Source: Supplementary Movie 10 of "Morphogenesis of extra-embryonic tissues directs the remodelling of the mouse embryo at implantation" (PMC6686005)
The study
The authors film mouse embryos cultured outside the mother around implantation, when the hollow blastocyst becomes the elongated egg cylinder, and use inhibitors to test what controls the shape change.

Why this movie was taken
It tests the role of actomyosin contractility, using the ROCK inhibitor Y27632 (100 µM in the methods; controls received the solvent DMSO). Embryos were recovered at E4.75 and carry E-cadherin-GFP, a marker of cell-cell junctions, displayed in magenta. There are four panels, one embryo each: top left, top right and bottom left are labelled Y27632; bottom right is labelled Control. Live embryos of this stage were imaged by multiphoton microscopy with 1 µm z-steps; whether the panels are projections or single planes is not stated. Frames are 5 min apart, 60 time points, about 5 h. No clock is printed. Each panel has a scale bar, length not stated for the movie. No tissues are labelled in the frames.

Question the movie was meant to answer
How do embryo shape, tissue arrangement and cell outlines change over time with and without the ROCK inhibitor?

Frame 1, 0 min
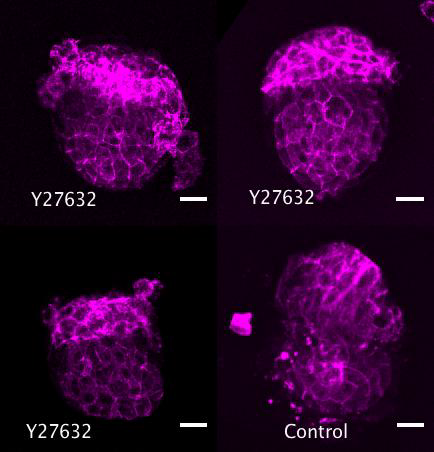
These are peri-implantation mouse embryos, in which polar trophectoderm sits over the pluripotent epiblast and primitive endoderm covers the epiblast's other side. In the prevailing account, polar trophectoderm then thickens, invaginates by apical constriction and forms extraembryonic ectoderm (PMC7816124), while the epiblast polarises and becomes cup-shaped, together building the egg cylinder. Another study of intact embryos found no fold and proposes an inversion of trophoblast polarity instead (PMC10157138). ROCK promotes myosin II activity, so Y27632 should weaken the tension that lets cells constrict apically and fold a sheet. The movie asks whether the embryo can remodel without that pull.

All four embryos have two domains. In the treated ones, an E-cadherin-rich cap, probably polar trophectoderm with its margin flaring over the tissue beneath, sits on a rounded dome of dimmer polygonal cells, probably primitive endoderm over epiblast. Brightness alone cannot settle these identities, since overlapping membranes and imaging depth also affect it. Cell outlines remain continuous, so junctions are intact at the outset. In the treated embryo shown in close-up (the enlarged embryo from here on), one conspicuously large rounded outline near the cap could be a cell rounding for mitosis or a group of cells.

The control already differs: it is waisted and more elongated, with elongated, aligned outlines in its upper lobe and bright debris nearby. Its shape at this point therefore cannot be credited to the treatment difference; change over time must be the test.

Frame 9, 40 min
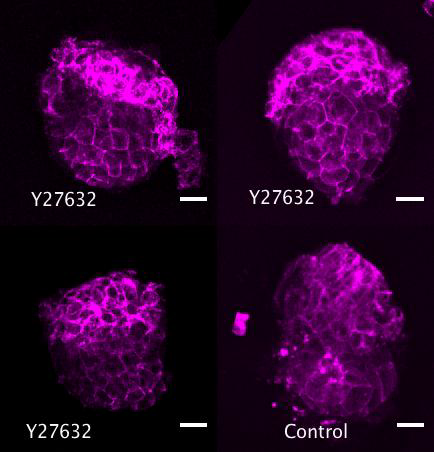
The ROCK-inhibited embryos are turning and broadening slightly while their cells stay joined. In the enlarged embryo, the cap's nearly straight lower border has become an arch, its flank reaching further down one side, while the dome beneath tapers toward its tip. The embryo widens by about 5% without changing length, as a turning or relaxing body could. The large outline near the cap has gone from rounded to a broad polygon sharing a long straight wall with its neighbour. It did not divide, which weakens the mitosis reading and favours a large, flat surface cell. Weaker cortical tension would let cells spread like this, but its straight walls and sharp corners give no sign that its junctions have gone slack.

The smallest treated embryo's cap deepens from a flat band into a mound, mostly within 15 minutes, as its protruding cell cluster draws in. That is fast for growth, so rearrangement or tilting is likelier. The third treated embryo changes little.

The control keeps its length, but its upper lobe's aligned outlines give way to a less ordered mesh, so either its cells are rearranging or a different depth is in view. No treatment-specific difference in elongation is evident yet.

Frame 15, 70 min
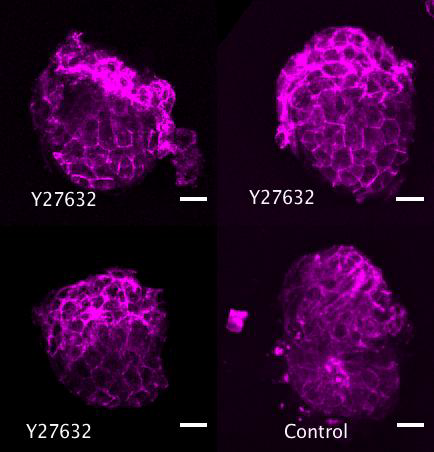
The ROCK-inhibited embryos are still cohesive, and much of their apparent reshaping is turning. In the enlarged one, the cap's flank descends on one side while the dome's tip swings to the other and fresh polygonal cells come into view along the far flank. The cells move together by roughly 10 degrees in 30 minutes around persistent long junctions, which fits a roll of the whole embryo better than local migration. The large cell loses its clear outline near the cap margin, so its fate is unresolved.

In the smallest embryo the cap margin also becomes oblique, reaching down one flank; spreading or tilt could explain this. The third embryo's cap thins from a broad patch toward a narrow oblique band, and the tissue at its end draws out into a knob. Beneath it, a few tall outlines stand upright in the dome, so cells there keep a columnar shape under the inhibitor.

The control's upper lobe regains long, aligned outlines, favouring a change in view over lasting disorder at 40 minutes. Outlines in its lower lobe converge on a bright focus, possibly polarised epiblast, though debris could contribute. Its length is nearly unchanged, so elongation still does not separate the treatments.

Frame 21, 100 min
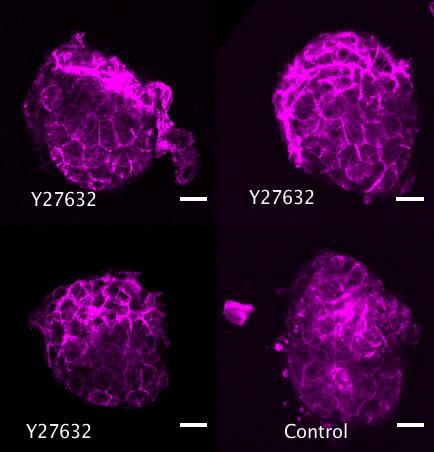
The control's upper tissue is moving inward as the embryo shortens slightly in view. Over 30 minutes the E-cadherin-rich, aligned membranes of its upper lobe shift steadily from near the outer margin toward the middle, while elongated cells come into view under the apex, roughly perpendicular to the surface. The flank also bulges. If this lobe is polar trophectoderm or its derivative, inward folding or packing could produce this. A slow tilt could too, and the embryo's length in view drops by about 4%, as tilting toward the viewer would cause. The lower lobe's focus holds its place within its lobe, with clearer outlines around it, strengthening the case for polarised epiblast over debris.

The ROCK-inhibited embryos stay rounded and cohesive. In the enlarged one, cap outlines flatten into arched bands as the flank continues to descend, fitting stretch, further roll or both. The smallest embryo's oblique cap margin largely levels out, so its earlier descent was not lasting spreading. In the third, the cap is now a thin arc, and tall, wedge-shaped outlines in the dome lean together toward its underside. Epiblast cells become wedge-shaped with clustered thin ends as they form a rosette (PMC3991392), so these may be epiblast beginning to polarise despite the inhibitor.

Rounded outlines become distinct in all three treated domes, including near the enlarged embryo's tip. Some may be mitotic, but I see no clear division.

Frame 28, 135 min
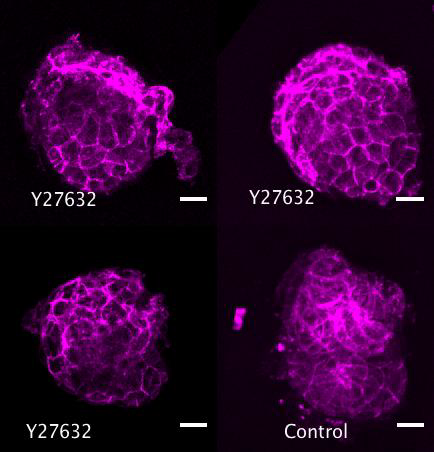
The control's tissues become more clearly organised around internal foci, still without lengthening. In its lower lobe, elongated outlines now radiate from the persistent focus like a rosette, strongly favouring polarised epiblast with apices gathered centrally. In the upper lobe, aligned membranes fan from a bright centre, which now lies well inside the lobe, while the apex narrows and the flank bulges as a separate shoulder. Infolding of polar trophectoderm would fit, but tilt remains possible. A thin, dim layer also begins to bridge the notch between the lower lobe and this shoulder, perhaps endoderm starting to climb the upper lobe.

The enlarged ROCK-inhibited embryo becomes rounder as its apex sinks, and its dome resolves into a sharper mosaic of polygons with continuous junctions. Cells there evidently keep E-cadherin contacts despite the inhibitor; roll or a new depth may explain much of the sharpening. The rounded outline near its tip gives way to smaller polygons between 110 and 120 minutes, possibly through division, though I see no furrow. A small, strongly outlined ring with a dark interior then persists nearby, perhaps a rounding or extruding cell or a small gap.

The smallest embryo's cap loses its central cluster and large outlines line one flank, suggesting spreading or another turn. In the third, wedge-shaped cells now form a clear fan whose narrow ends converge beneath the cap, like half a rosette. Cells can evidently still take a wedge shape under the inhibitor, but no E-cadherin-rich focus marks their meeting point as it does in the control.

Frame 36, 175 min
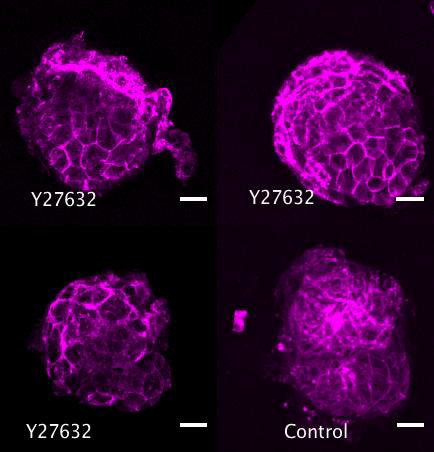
The control's outer tissue closes the gap between its two lobes, still without clear lengthening. The dim layer on the flank now runs smoothly from the lower lobe up to the shoulder, filling the notch that marked the waist. This is where visceral endoderm would be expected to spread over extraembryonic ectoderm, and in the study's untreated companion embryos the waist likewise fills as the outer layer climbs; a turn could still contribute. Inside the upper lobe, the E-cadherin-rich fan becomes a centre with outlines radiating from it on most sides, though it occupies much the same area as at 135 minutes. Infolding or apical clustering of trophectoderm would fit. The cleft separating apex from flank shallows. The lower lobe's focus persists but spreads into a short streak, so its epiblast-like polarity appears retained.

In the enlarged ROCK-inhibited embryo, the small ring near the tip widens into an oval as neighbours lengthen toward the tip. Relaxation of a small cell surface, or roll exposing more of it, fits better than extrusion. Its junctional mosaic remains continuous.

In the third treated embryo, a circular outline appears beside the fan of wedge-shaped cells around 155–160 minutes and is lost by 175, possibly a mitotic cell, but no daughters are distinguishable. In the smallest embryo, the dim dome cells now stand out as a rounded lobe on one side, set off by a notch, while strongly outlined cells line the opposite flank.

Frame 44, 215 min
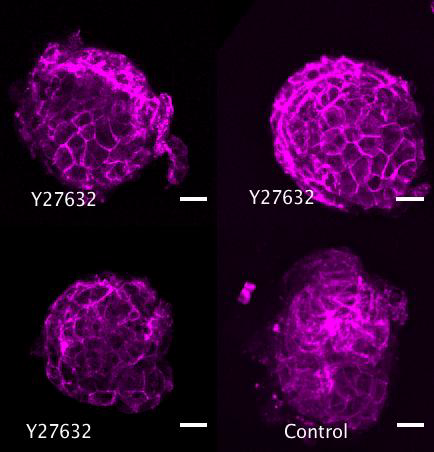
The control's lower tissue lengthens slightly along the embryo's main axis while keeping its internal organisation. Its probable epiblast focus persists as an axial streak, and the lobe becomes slimmer and more in line with the upper one, whose E-cadherin-rich centre also stays compact. Clear polygons replace long curved outlines on the lower flank, and the shoulder sharpens into a protruding cell cluster. Nearby debris and both lobes shift in the same rotational sense, so turning contributes; the length gain is only a few percent, weak evidence for elongation.

The treated embryos remain round. In the enlarged one, a central polygon shrinks as neighbours broaden, suggesting that cells still exchange surface area with junctions intact, perhaps using residual myosin or passive relaxation. The oval near its tip becomes smaller again, so its widening was not lasting relaxation. The smallest embryo's flank outlines fragment into smaller cells and a bright spot, while a cap cell appears flattened. The third shows a rounded dome outline around 190 minutes, then smaller polygons there; division is possible but unresolved.

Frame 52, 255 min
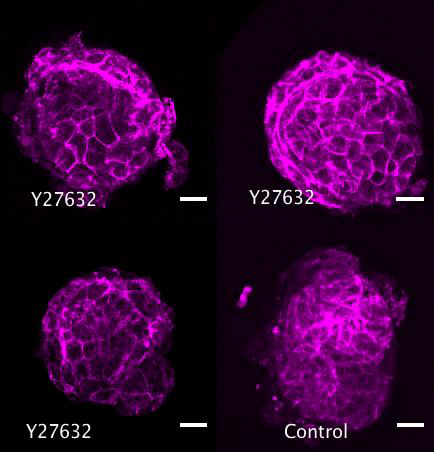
The control's two tissues keep reshaping internally, but the slight lengthening seen at 215 minutes does not clearly continue. In the lower lobe, the E-cadherin streak gradually bows into an arc around a rounded group of dimmer outlines. The probable epiblast focus may be opening or rotating, but a tissue boundary would look similar, so my reading of the streak as gathered apices is less secure. The upper focus broadens into branching, elongated membranes, possibly by loosening or a change of view.

The ROCK-inhibited embryos remain cohesive and round overall. In the enlarged one, dome polygons reorganise and clear outlines on the flank give way to a fine mesh, while the ring near the tip persists, too long-lived for ordinary mitotic rounding if it is one cell. In the smallest, aligned outlines form an oblique band beside a thinly outlined bulge, showing that some local deformation continues despite the inhibitor. The third embryo largely preserves its polygon pattern, suggesting limited neighbour exchange.

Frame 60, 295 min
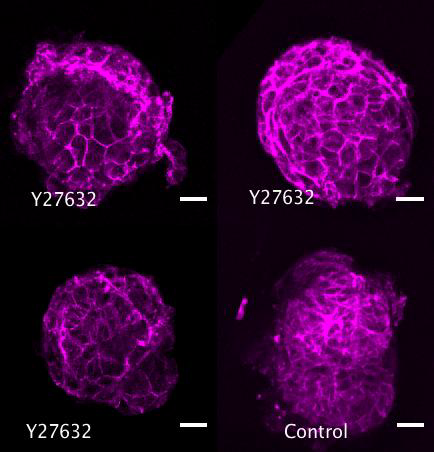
The control embryo ends with its upper tissue still gathered inside the upper lobe, but more loosely than before, and again without lengthening. Branching E-cadherin-rich membranes briefly draw into a star around 275 minutes, then spread into a broader mesh, so the loosening seen at 255 minutes is not reversed. Apical clusters that come and go would fit, as would a changing view. In the lower lobe, the arc breaks up into a mesh of small polygons, so I can no longer follow the probable epiblast focus. The dim layer still runs up the flank and the waist stays filled, so that change has lasted.

In the enlarged ROCK-inhibited embryo, flank cells slip toward the edge together as the embryo turns back about 10 degrees against its earlier rotation. The ring near the tip becomes angular from about 275 minutes, then is lost among its neighbours, arguing against extrusion. A large outline below the cap shrinks steadily, perhaps through residual contractility, extrusion or changing depth. In the smallest embryo, the oblique band bends into an arc bordering the bulge, and a small cluster of short outlines radiates from one point on the opposite flank in the last frames. The third keeps its wedge-shaped cells and thin cap.

Over five hours treated cells stay cohesive and can form fans and small radial clusters, but none builds the large E-cadherin-rich centre or climbing outer layer seen in the control. The control's different starting shape and view prevent attributing that to ROCK inhibition from this movie alone.

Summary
In peri-implantation embryos, polar trophectoderm over the epiblast is thought to thicken and fold inward by apical constriction (PMC7816124; disputed in PMC10157138) while the epiblast polarises, and myosin activated by ROCK is a likely source of the pull. At 0 min, the treated embryos have an E-cadherin-rich cap, probably trophectoderm, over a dome of polygonal cells. The control is already waisted and more elongated.

The treated embryos stay cohesive. The enlarged one turns and rounds up (aspect ratio 1.34 at 0 min, about 1.15 by 240 min) as its cap flattens into arched bands. The smallest loses its distinct cap margin by 135 min, and its dim dome cells end up as a lobe on one side. In the third, the cap thins to a narrow arc by about 75 min, above a fan of wedge-shaped cells that is clear at 100–145 min.

In the control, upper membranes move inward between 70 and 135 min and remain as a radiating centre, which loosens after 235 min. Its lower lobe shows a rosette-like, probably epiblast, focus that is clearest at 135 min and lost by 295 min. From about 115 to 175 min a thin, dim layer, possibly visceral endoderm, fills the notch between the lobes.

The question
The movie answers partly. Without inhibitor, the embryo gathers elongated outlines around large internal foci, and an outer layer appears to climb across its waist (0, 135 and 175 min). It does not elongate: its length in view dips about 4% near 100–120 min and then recovers, and it becomes broader relative to its length. With inhibitor, cap cells flatten, thin or lose a distinct margin, and no embryo builds a comparable E-cadherin-rich centre or climbing layer. Wedge shapes and small radial clusters still form, so ROCK inhibition does not abolish every step toward a rosette. Rounding alone does not separate the conditions. This fits a need for contractility in folding the trophectoderm and in endoderm spreading, and in other work 20 h of the same inhibitor left the epiblast flat or spread (PMC7816124). It does not prove it: there is one control, which starts at a different shape, and turning, unknown depth and unlabelled tissues confound the comparison.

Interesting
1. In the enlarged treated embryo, flattened outlines form nested bands around the flank (135–295 min), and the strongly outlined area roughly doubles over the movie. Trophectoderm that cannot constrict might stretch over the epiblast instead. Moderately sure of the bands, unsure of the cause: roll could expose them, and polar trophectoderm can also become highly stretched in untreated culture (PMC8826647). Test: CDX2 staining, three-dimensional cell tracking and inhibitor washout.

2. In the third treated embryo, wedge-shaped cells converge beneath the cap (100–145 min) without the bright focus seen in the control. Epiblast cells might elongate and taper without ROCK but need it to gather their apices. Fairly sure of the fan, unsure of its identity and of whether a focus lies at another depth. Test: OCT4, aPKC and phospho-myosin staining in full volumes, with and without inhibitor.

3. The control's dim layer bridges the waist by 175 min, whereas the smallest treated embryo's dim dome cells stand apart as a lobe from about 155–175 min to the end. If both are endoderm, it might spread over the upper tissue only when that tissue folds inward and makes room. Fairly sure of the layer and the lobe, unsure of their identity, since turning could bring either into view. Test: film a PDGFRA reporter for endoderm in full volumes in more embryos, adding the inhibitor before or after folding.

